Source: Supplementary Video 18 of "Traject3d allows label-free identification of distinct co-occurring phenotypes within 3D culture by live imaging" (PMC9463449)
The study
The authors grow human PC3 prostate cancer cells and PC3-derived sublines as 3D spheroids on a thin layer of Matrigel and film them without labels by phase contrast (IncuCyte, 10x, hourly). Software outlines and tracks each spheroid, sorts every time point into one of sixteen states (A to P) by size, shape and movement, and groups tracked spheroids with similar state sequences into 23 'trajectories'.

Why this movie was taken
One animation was made per trajectory; this is trajectory 18. Left to right: (1) motif, letter height giving the proportion of spheroids in each state, building up over time; (2) map of representative state outlines placed by principal components, with grey lines for transitions between states and circles for staying in one (darker, higher proportion); (3) phase image of one computer-chosen representative spheroid, outline coloured by its current state, in the same colours as the letters; (4) Area, Displacement and DistanceTraveled against frame number. Clock at lower left, 1 to 96 hrs, 96 frames. No scale bar visible; the representative's subline is not stated.

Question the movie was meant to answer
How do state, size, shape and movement of spheroids in this trajectory behave over four days?

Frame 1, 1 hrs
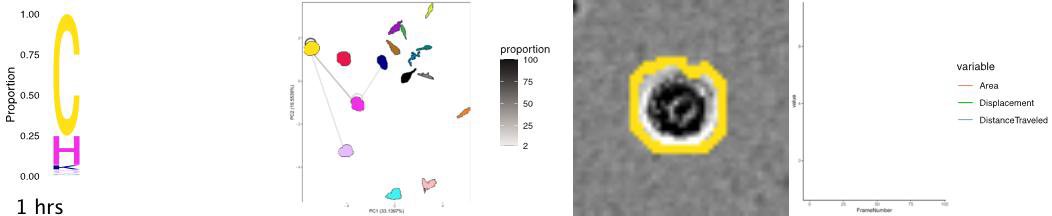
PC3 cells come from a metastatic prostate cancer. On a thin bed of Matrigel, a gel of laminin and collagen IV, they can divide and stay attached to one another, building a spheroid. Its form reflects a contest: cell-cell adhesion and cortical actomyosin tension pull the cluster round, whereas integrin adhesion to matrix and actin-driven protrusion pull cells outward into it. Growth adds area, and traction on the gel can move the whole body. The experiment asks how these behaviours combine over four days in spheroids sharing a similar sequence of states.

At 1 h, the representative is compact and nearly round, with no elongated protrusion or invading chain. Its dark body and bright phase halo fit a thick, rounded object that has spread little, probably because matrix adhesions are still immature or cortical tension dominates. The curved texture inside could be cell borders or refractile cytoplasm, so I cannot tell one cell from a small cluster. The small notch at its edge is too near the outline's resolution to call a protrusion or a blebbing cortex.

The group starts similarly: about three quarters are in the representative's state, C, and most others are in H, another compact form. Growth and movement have no history yet.

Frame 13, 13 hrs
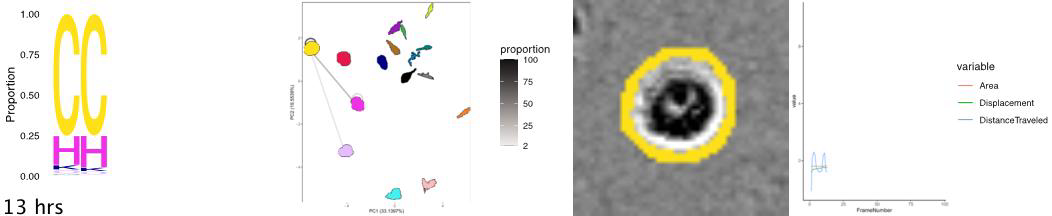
The spheroid briefly loses its round form and then regains it, perhaps because a cell divided. Until 7 h it stays compact around a ring-like centre. By 8 h one flank frays, at 9 h the body is an oval with a dent, and at 10 h it is drawn into two ragged lobes, which takes the representative from C into H for that hour. At 11 h a bright cleft lies between two dark bodies, and by 12 to 13 h they have closed back into a near-round mass. A cytokinetic furrow followed by daughters that stay adherent would fit this pace, but the ragged margin also fits a burst of blebbing, no mitotic figure is resolved, and two existing cells rotating past each other remains possible.

Either way, cohesion and cortical tension apparently outweigh outward pull: no protrusion persists in the matrix, and the bump seen at 3 h is gone by 5 h. The dark body covers about a tenth more area than in the first hours, a small gain. DistanceTraveled jumps around 3 to 5 h and 10 to 12 h, but the study's animations of trajectories 1 and 19 jump at the same hours, so a shared plate or registration shift is likelier than jostling. The group's C and H proportions barely change at 13 h.

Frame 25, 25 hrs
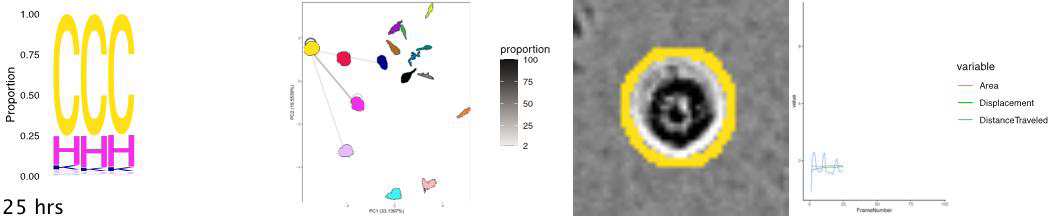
The spheroid holds itself compact and slowly enlarges while its contents keep rearranging, as expected if cohesion and cortical tension still dominate over pull from the matrix. No new cleft or lasting elongation appears. Its interior is patchy and branched from 15 to 21 h, then ring-like by 23 to 25 h, which suggests cells or cytoplasm shifting inside a stable boundary. The ring could be a nucleus, a cell arrangement or just the optics of a thick, rounded body, so I would not call it a lumen.

One flank is less steady: from 18 to 21 h a thin arc lies beyond the dark body, and by 25 h only a diffuse grey rim remains. This may be a thin, short-lived lamella or bleb, although a focus fringe could look similar.

The dark body at 21 to 25 h averages about a sixth more area than at 14 to 18 h, so the representative is probably growing while it stays round, although focus alters this measure. The plotted Area stays nearly flat and may be a group average. DistanceTraveled jumps again around 20 to 21 h, as it does in trajectory 1, so it says little about movement here. The group remains mostly C, with a rare transition toward K newly drawn.

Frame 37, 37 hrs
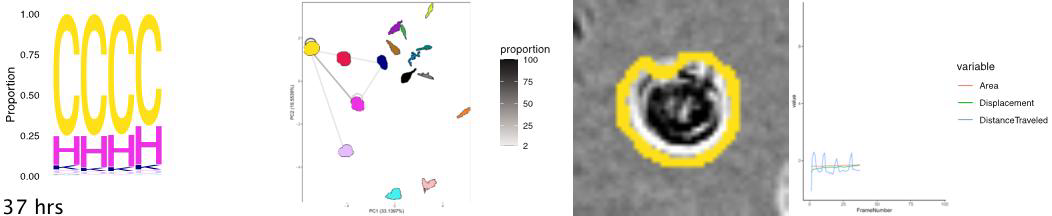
The spheroid splits cleanly in two and closes again, and this is a good candidate for a cell division. It is a round body at 26 to 31 h. One hour later, at 32 h, two smooth, nearly equal rounded bodies lie side by side with a straight bright gap between them, and the representative enters H for that hour. Each covers about half to two thirds of the round body's area and together they cover only about a sixth more, which suits one round cell dividing better than an end-on pair turning side-by-side, where each would look about as large as before. No mitotic figure is resolved, and a tightly pressed pair pulling apart remains possible.

From 33 to 35 h the two press together into an oval with a seam, back in C. The seam fades at 36 h, and by 37 h they form one rounded mass with a notch and ragged lobe on one flank. Cell-cell adhesion probably widens their contact while cortical tension smooths the outside. Thin arcs beyond that flank at 31 and 37 h may be blebs or a short lamella, but nothing extends into the matrix.

The DistanceTraveled jump at 30 to 32 h is shared with other trajectories, so it need not reflect the split. Across the group, H gains a little from C, so most spheroids stay compact.

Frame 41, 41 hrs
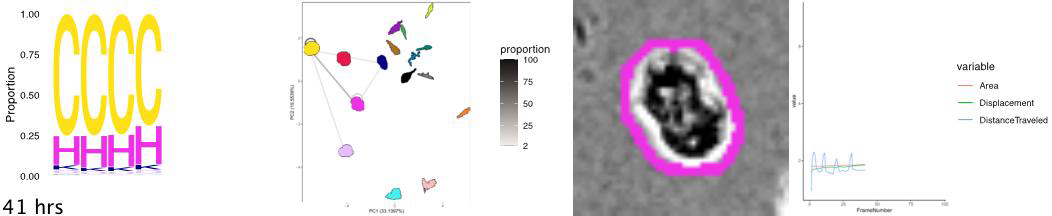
The spheroid now lengthens as a single body over three hours, so whatever keeps it round, probably cortical tension, is being outpaced for the moment. From a nearly round mass at 38 h it becomes oval at 39 h, longer at 40 h, and by 41 h has a shallow waist on one flank, which takes the representative from C into H, as the two-lobed forms at 10 and 32 h did. Unlike at 32 h, no bright cleft divides it. Several dark and bright patches inside would fit two or more cells spreading along one axis, perhaps the products of the earlier split, although cells rotating into a side-on arrangement could also do this.

DistanceTraveled stays low, so nothing points to unusual travel. The notch at 37 h is gone by 38 h, but an uneven edge and layered grey rim return by 40 h, again suggesting short-lived blebs or lamella, or focus fringes. No invading protrusion forms. The motif adds no new column in these hours, so it says nothing about the group.

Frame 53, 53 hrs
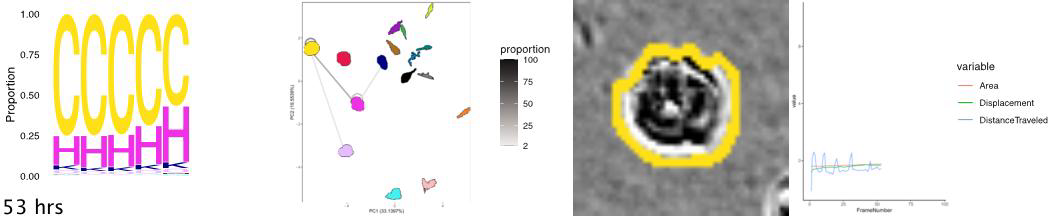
The spheroid pulls itself round again and grows, so the lengthening at 41 h was another reversible episode. At 43 h a waist on both flanks divides it into two broad lobes, although it is already back in C. By 45 h the lobes have merged, and at 47 h it is nearly circular. Cell-cell adhesion and actomyosin tension probably drew the cells back together, though rotation could contribute. In other work, PC3 cells in Matrigel hold together through N-cadherin yet lack α-catenin, its usual link to actin [PMC3554680], which could make such contacts easy to rearrange.

The dark body at 47 to 51 h covers nearly half as much area again as at 37 to 40 h, the clearest growth so far, though flattening could add to it. From 49 h the contents become patchier, and the spheroid is slightly oval at 51 h, then squat with a seam and ragged upper flank at 53 h. More cells packed together could produce this, but no division is resolved. The ragged edge fits blebbing or shifting surface cells, and no protrusion extends into the matrix. A neighbouring spheroid at the corner of the field comes closest around 48 h without touching.

Across the group, H reaches about a third at C's expense by 49 h: more spheroids are changing form, but most remain compact.

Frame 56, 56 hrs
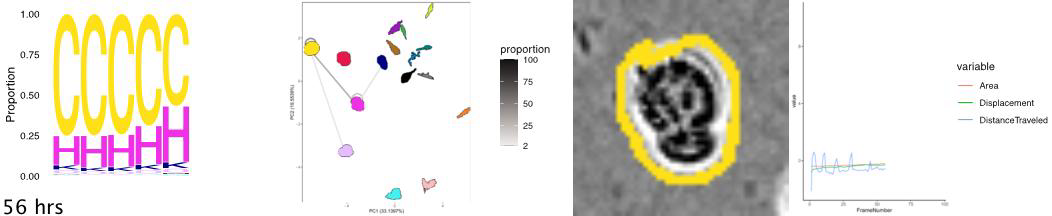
The spheroid changes from squat to elongated and then partly separates one small lobe from a larger mass, so the cluster probably stays bound by adhesion while its surface cells shift. It is a smooth oval at 54 h and egg-shaped at 55 h, with a dense dark patch near one pole. By 56 h a waist sets off a compact lobe at that pole, perhaps one cell. The split at 32 h gave two similar bodies; this uneven one, with several patches in the larger part, favours more than two cells.

A cell moving outward or the cluster rotating could produce this, as could division. The bright spot near that side at 54 h is gone by 55 h, and smaller bright spots were already present at 52 and 53 h, so I would not call it mitosis or a vacuole.

The ragged flank smooths by 54 h, but a notch and thin arcs return opposite the lobe at 56 h, consistent with short-lived blebs. Nothing invades the matrix. The representative stays in C although it is lobed, and its size holds roughly steady; the motif adds no new column.

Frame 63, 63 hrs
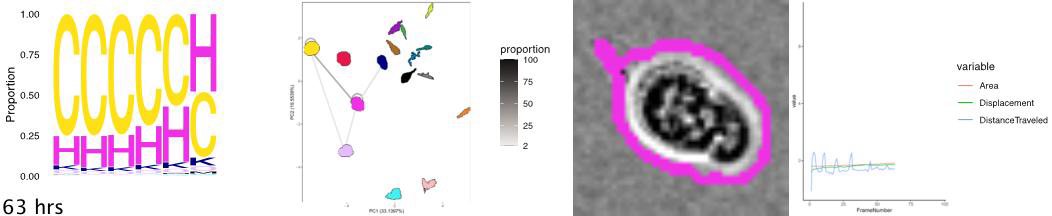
The spheroid keeps its small lobe for the whole interval, unlike the earlier splits that closed within hours, so one surface cell or a small group is probably holding a lasting position at the pole. The waist is shallow at 57 h, but by 59 h bright clefts cut in from both sides and leave only a narrow bridge, probably a remaining cell-cell contact. From 61 h one cleft dominates as the lobe and the long axis swing round. The lobe may be crawling over its neighbours, or the cluster may be turning on the matrix.

At 63 h the representative enters H and its outline grows a thin spur opposite the lobe. A dark rod-shaped object has lain in the gel on that side since the first day, and the gap to the spheroid has been narrowing. The outline has most likely reached this object, so the spur is not a protrusion of the cells. The body was already as lengthened at 57 to 60 h while in C, so the captured object probably helped switch the state. The ragged flank and shifting arcs still suggest blebs or short lamellae.

Across the group, H overtakes C at 61 h, at about half against 40%, so a less round form is becoming common without evident invasion in the representative.

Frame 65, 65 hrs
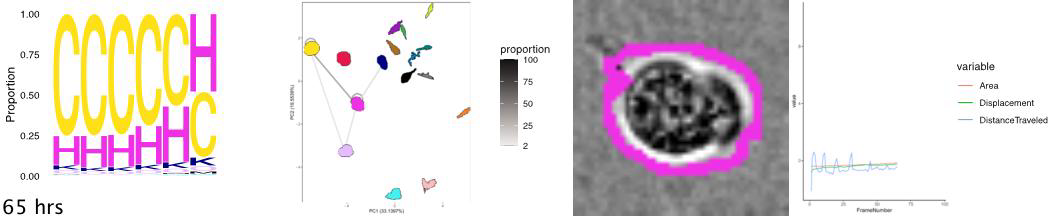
The spheroid draws its polar lobe back against the main body, as expected if cell-cell adhesion widens the contact between them while cortical tension smooths the surface. At 64 h the larger mass is nearly round and the lobe is a small cap at its pole. By 65 h the lobe lies as a broad crescent along that pole, leaving only shallow indentations in a rounded oval. A lobe cell spreading over its neighbours could do this, as could the cluster turning. The finely patchy interior still fits several cells, but no division is resolved.

A thin arc stands off one flank at 64 h and is gone by 65 h, consistent with a transient bleb or lamella, or a focus fringe.

The rod-shaped object in the gel now lies mostly outside the outline, separate from the dark body, which supports reading the spur at 63 h as that object. The outline still kinks toward it in both hours, so it may be helping to keep the rounded body in H. The motif adds no new column.

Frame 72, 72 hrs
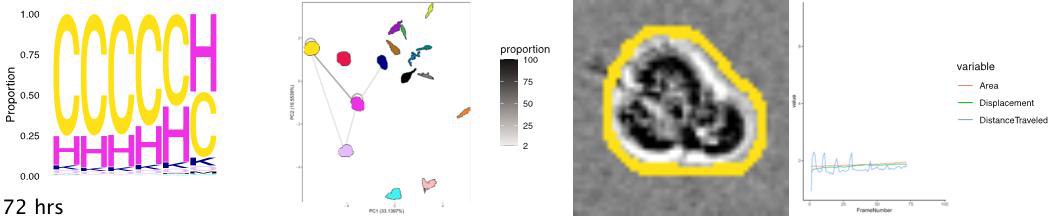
The spheroid detaches its polar lobe again, reabsorbs it, then becomes three-lobed, so its cells are probably exchanging positions while cell-cell adhesion keeps them together. The lobe stands out behind a cleft at 66 h and is smaller and tighter at 67 and 68 h, so the flattening at 65 h was only brief. By 69 h the body is one rounded mass. After a flank notch at 70 h and an oval at 71 h, clefts at 72 h set off a polar lobe and partly divide the larger mass. Three lobes strengthen the case for more than two cells, but whether the same cell forms the polar lobe each time cannot be told. Cluster rotation could contribute, and no division is resolved.

The dark body now averages about a fifth more area than at 57 to 62 h, so growth probably continues through these rearrangements.

The representative is in H while nearly round at 69 h and in C at 72 h when most lobed. From 66 to 71 h the outline keeps a corner toward the rod-shaped object in the gel; at 72 h it leaves the object out and bridges the clefts smoothly. Its state here may therefore report the outline more than the cells' arrangement.

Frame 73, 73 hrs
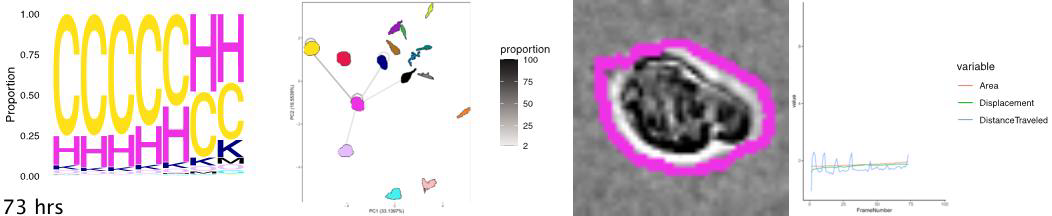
The spheroid closes the cleft that partly divided its larger mass within an hour, while the polar lobe stays separate. This suggests that cell-cell adhesion and cortical tension are reuniting cells in the main body without yet drawing in the lobe. The three lobes at 72 h become a smoother oval mass with one lobe at its pole, still set off by a cleft on one side. The ragged flank is replaced by a dark rim over a thin bright seam running toward the lobe, perhaps a surface cell flattening over its neighbours, though a turning cluster or a focus change could look the same.

The representative returns to H as its outline again grows a corner toward the rod-shaped object in the gel, which may contribute along with the lengthened body. No protrusion of the dark body reaches it. DistanceTraveled jumps at this hour, but it does so at about the same time in other trajectories, so it need not be this spheroid moving.

Across the group, both H and C slip, to about 42% and 36%, as K rises to about 14% and M also gains, so some spheroids are leaving the two commonest forms.

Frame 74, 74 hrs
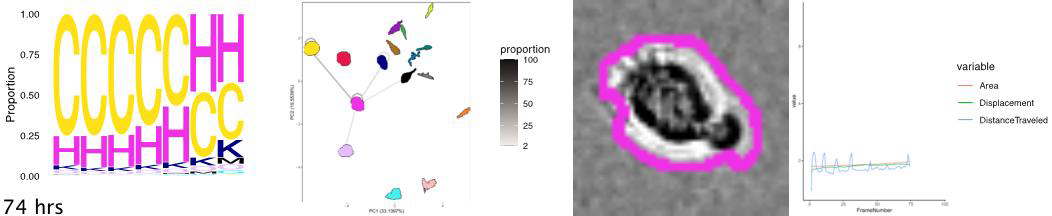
The polar lobe rounds up and reduces its contact with the main body, so for this hour cortical tension in the lobe probably outweighs the adhesion that would spread it over its neighbours. At 73 h it was broad and cleft on one side only. By 74 h it is a smaller, nearly circular body, cleft on both sides and joined by a narrow neck.

The flank seam and overlying dark rim that ran toward the lobe are gone. A flattened surface cell may have retracted into the lobe, although rotation or a focus change could also explain this. Rounding before division, a dying cell or a large bleb would look similar, and nothing here separates them.

The main body tapers toward the lobe, and its opposite pole has a pale, ragged fringe that may be blebs or a short lamella. The outline's bulge there includes this fringe, so it does not show invasion. The representative stays in H. Its dark body looks smaller than at 73 h, which in one hour fits stacking in depth or a focus change better than loss of material.

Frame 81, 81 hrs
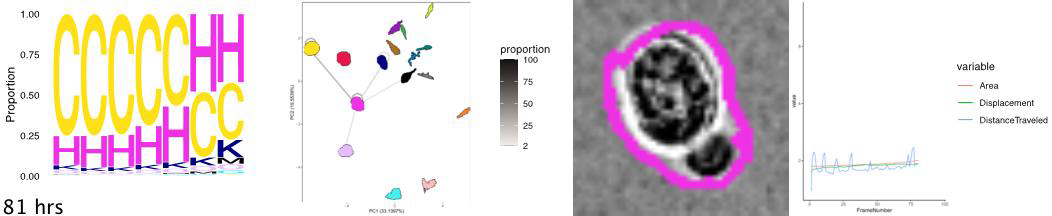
The spheroid keeps its polar lobe as a distinct body throughout these hours, probably one cell held by limited adhesion while cortical tension keeps both parts rounded. A bright seam separates the lobe from the main body at 75 and 76 h, and the lobe alternates between a cap pressed to the pole at 79 to 80 h and a rounder body at 81 h. They stay together as the long axis swings by 81 h, so a contact hidden by the phase halo probably persists, although shared matrix could also hold them. Seven hours without a visible split or collapse make mitotic rounding or a single bleb unlikely explanations for the lobe; a dying cell remains possible.

The main body rounds up, becomes irregular at 77 h, then smooths again, consistent with a brief episode of cortical remodelling or cell rearrangement. The DistanceTraveled burst at 76 to 78 h cannot support this, because trajectories 1 and 19 burst at the same time, pointing to a shared plate or registration shift. Arcs beside one flank at 79 to 81 h could be a lamella, a flattened cell or focus fringes. The dark body swings by a fifth or more from hour to hour without lasting change, probably with focus or tilt. The representative remains in H.

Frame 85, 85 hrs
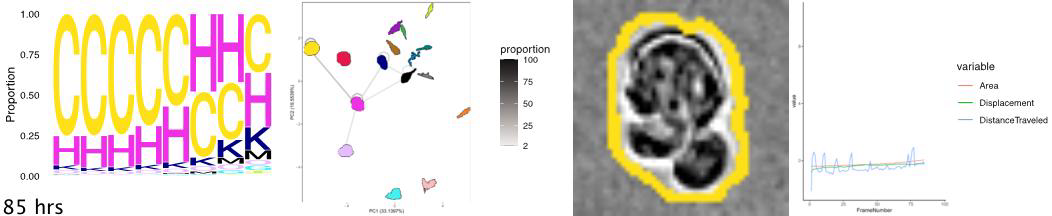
The spheroid's main body gives rise to a second lobe beside the polar one, probably as an outer cell loosens its contact with the cells above it. The main body rounds at 82 h and is joined to a smaller polar lobe by a dark bridge at 83 h. By 84 h a bright gap marks off a dark crescent at its lower pole, and by 85 h that crescent is a distinct lobe bounded by a curved seam. The polar lobe's area has meanwhile grown by more than half from 84 h, so the new lobe probably did not split from it. The main body looks smaller as both lobes gain, which fits cells moving out of it. Division within the main body or rotation revealing a hidden cell remains possible.

The opposite flank turns ragged at 82 h, pale by 84 h, then has smooth arcs again, fitting surface remodelling, though focus may contribute. Nothing invades, but the outline encloses about a third more area at 85 h than at 82 h, partly because the lobes splay out.

The representative flips between C and H, ending in C while clearly lobed, again showing C need not mean round. Across the group, C edges just above H while K reaches nearly a fifth, so the shift toward H has not simply continued.

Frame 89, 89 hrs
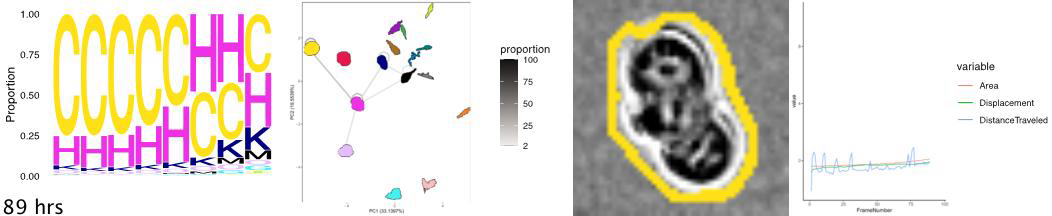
The spheroid draws its second lobe back in while its surface keeps throwing out short-lived bulges, so cell-cell adhesion and cortical tension are probably still reversing each loosening. The second lobe is a separate small body at 86 h, shrinks against the main mass by 87 h, and by 89 h is only a dark corner of it. The neighbouring flank turns ragged at 87 h, forms a lobe behind a curved seam at 88 h and is nearly smooth at 89 h. That lobe could be a shifting cell or a large bleb, though hourly frames cannot show whether it is one event. The polar lobe persists and meets the main body more broadly by 89 h.

From 86 h, two dark spots in paler surrounds recur within the main mass. They may be nucleoli in two nuclei, supporting several cells, but vacuoles or optics could look similar.

The representative alternates between C and H every hour while remaining clearly lengthened, so neither letter tracks its elongation closely. No protrusion enters the matrix, which fits rearrangement without invasion.

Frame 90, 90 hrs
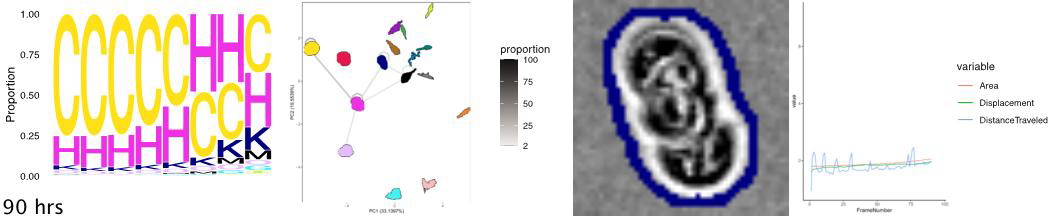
The spheroid stretches into a smoother capsule, with its cells apparently stacked in a row. Cell-cell adhesion is probably keeping them in register while cortical tension no longer rounds the whole cluster. The dark corner left by the second lobe at 89 h no longer stands out from the flank. The main body, broad and centred on one pale zone at 89 h, now has an upper cap behind a curved bright seam and a narrower middle part, with the polar lobe still beyond it. This probably reflects the outer cell slotting between its neighbours, although cluster rotation or a focus change could also reveal such layers.

Two dark spots in pale surrounds now lie one beyond the other along the axis, modestly favouring nuclei in separate cells. No division is resolved.

The representative enters K, its first state other than C or H. Because no protrusion reaches the matrix and the outline is the longest relative to its width so far, K here reflects elongation without evident invasion.

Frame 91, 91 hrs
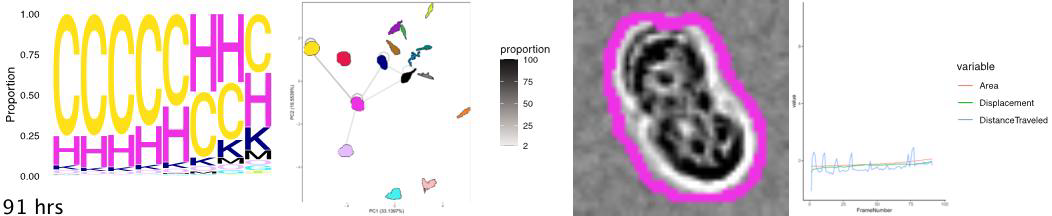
The spheroid turns its stacked capsule into two broad lobes joined across a wide, pale middle, so its cells have probably widened their contacts with one another while cortical tension rounds each end. The curved seam that set off the upper cap at 90 h is gone, along with the layered rings of the middle part. The polar lobe now forms a larger, rounder body, with a waist on the flank above it. The middle cell may have settled against the polar one, although a tilt of the cluster or a focus change could also erase the seams.

Several dark spots now lie in the pale interior, more than the two I read as possible nucleoli. They could be multiple nucleoli, vacuoles or granules, so they no longer help count cells.

A thin arc beside the upper lobe again fits a short lamella, bleb or focus fringe. The representative returns from K to H after a single hour, so the capsule was transient, and its enclosed area is unchanged: the cells changed arrangement more than amount.

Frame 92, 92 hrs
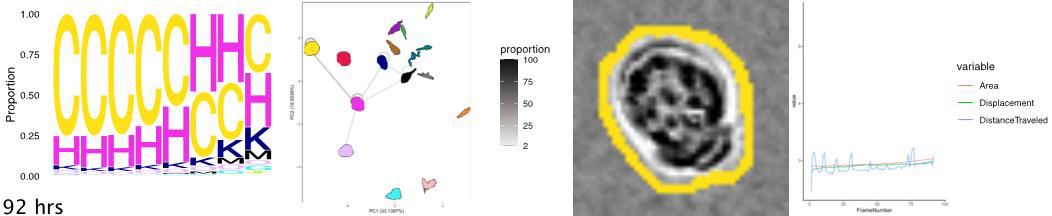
The spheroid pulls its two lobes into one compact oval within an hour, so cell-cell adhesion and cortical tension probably again overcome elongation. The waist seen at 91 h has gone, and the large rounded polar lobe has become a shallow cap of nested dark crescents against the main body. An outer cell has probably flattened over its neighbours or slid partly above or below them. The outline encloses about an eighth less area, which fits cells stacking in depth or the cluster tipping toward end-on, rather than loss of material.

A notch and pale fringe where the cap meets one flank suggest that the contact is still being remodelled, although focus could exaggerate the layers. Dark spots remain scattered in the pale interior; no division or invasion is resolved.

The representative returns to C. Its smaller outline produces no dip in the plotted Area, which supports reading the curves as group averages that say little about this spheroid's own growth and movement.

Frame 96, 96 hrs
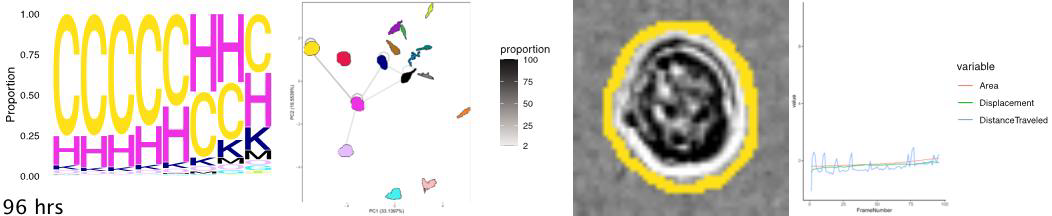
The spheroid absorbs its polar lobe and ends nearly round, so cell-cell adhesion and cortical tension probably still restore its form on day four. At 93 h the lobe is a small body behind a bright cleft. By 94 h it has merged into a broad, uneven mass, and by 96 h no lobe remains in a smooth oval. The lobe cell has probably spread into or over its neighbours, although rotation could hide it.

Meanwhile the opposite flank turns grainy and ragged at 95 h, then smooths, consistent with brief blebbing or cell shifting. A small dark knob on the adjacent flank at 95 h shrinks by 96 h, perhaps a retracting bleb or debris. Arcs outside the body recur, and the outline partly excludes them at 93 h, so it measures such thin material inconsistently.

The dark body now covers about three times the area it did in the first hours, so the representative has grown substantially while keeping a compact form. It stays in C. The group's last column, from 85 h, has C and H close to equal and K a minority: these spheroids mostly alternate between C and H. In the representative, cells rearrange repeatedly without evident invasion, and the clean split at 32 h remains the best candidate for a division.

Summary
PC3 spheroids on Matrigel balance cohesion and cortical tension, which round the cluster, against cell rearrangement and matrix adhesion, which deform it. Here the rounding forces probably prevailed repeatedly while the spheroid grew. The representative began as a small, nearly round body, became ragged and two-lobed at 10 h and closed by 12 to 13 h. At 32 h a round body was replaced within an hour by two nearly equal rounded bodies with a straight gap between them, the best candidate for a division; they pressed together and looked like one mass by 37 h. It elongated at 41 h and rounded by 47 h. From 56 h a polar lobe persisted for hours, flattened and detached again, and the body had three lobes at 72 h. A second lobe appeared by 85 h and was largely reabsorbed by 89 h. After a brief capsule at 90 h, the spheroid ended as a smooth oval. Its dark body covered about three times as much area in the last hours as in the first. No mitotic figure was resolved and no invading chain appeared.

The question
The movie answers this partly. Group state is clearest: C makes up about three quarters at 1 h, H overtakes it at 61 h, and C and H are nearly equal at 85 h, with K nearly a fifth. The motif and map update only every 12 h. The representative visits H at 10, 32 and 41 h, then mostly from 63 h, and K only at 90 h. Its letters do not simply mean round or elongated: it is in H when nearly round at 69 h and in C when lobed at 85 h. From 63 h some H calls may come from an outline reaching a rod-shaped object that lay in the gel from the first day. Plotted Area and Displacement rise gently, but they do not follow the representative's outline and are probably group averages. DistanceTraveled bursts near 4, 11, 21, 31 and 77 h also occur in trajectory 1, whose representative barely changes, and nearly all of them in trajectory 19. They probably record plate or registration shifts, not jostling. Trajectory 17, by contrast, shows a steep Displacement rise, so group travel here is small. The representative ends up about half a starting diameter nearer the object between 10 and 62 h, which fits little net travel if the object is still.

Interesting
1. A polar lobe repeatedly separates and rejoins from 56 h to 94 h. It could be a cell with weaker adhesion exchanging neighbours. PC3 cells elsewhere use N-cadherin contacts but lack α-catenin [PMC3554680], which might make contacts easy to loosen. I am moderately confident in the lobe, less so that it is one cell. Mosaic nuclear and membrane labels with 3D imaging every few minutes would test this, as would partial N-cadherin blockade.

2. The body rounds again after nearly every deformation, suggesting that actomyosin tension and adhesion limit outward spread. The recovery is clear, but its cause is a guess, because rotation can mimic it. Myosin inhibition should slow recovery if tension drives it; 3D tracking would separate rotation.

3. The split at 32 h may be the step from one cell to two. In the same kind of assay, PC3 structures arise from plated single cells [PMC9997661]. The two halves' sizes fit division, but hourly frames miss mitosis. A nuclear label would settle it.

4. Ragged flanks and thin arcs come and go, perhaps blebs or short lamellae that probe the matrix without invading. Confidence is low because focus fringes look similar. Fast imaging of F-actin and membrane would distinguish them, and Arp2/3 or ROCK inhibition would test whether protrusion or contractility makes them.

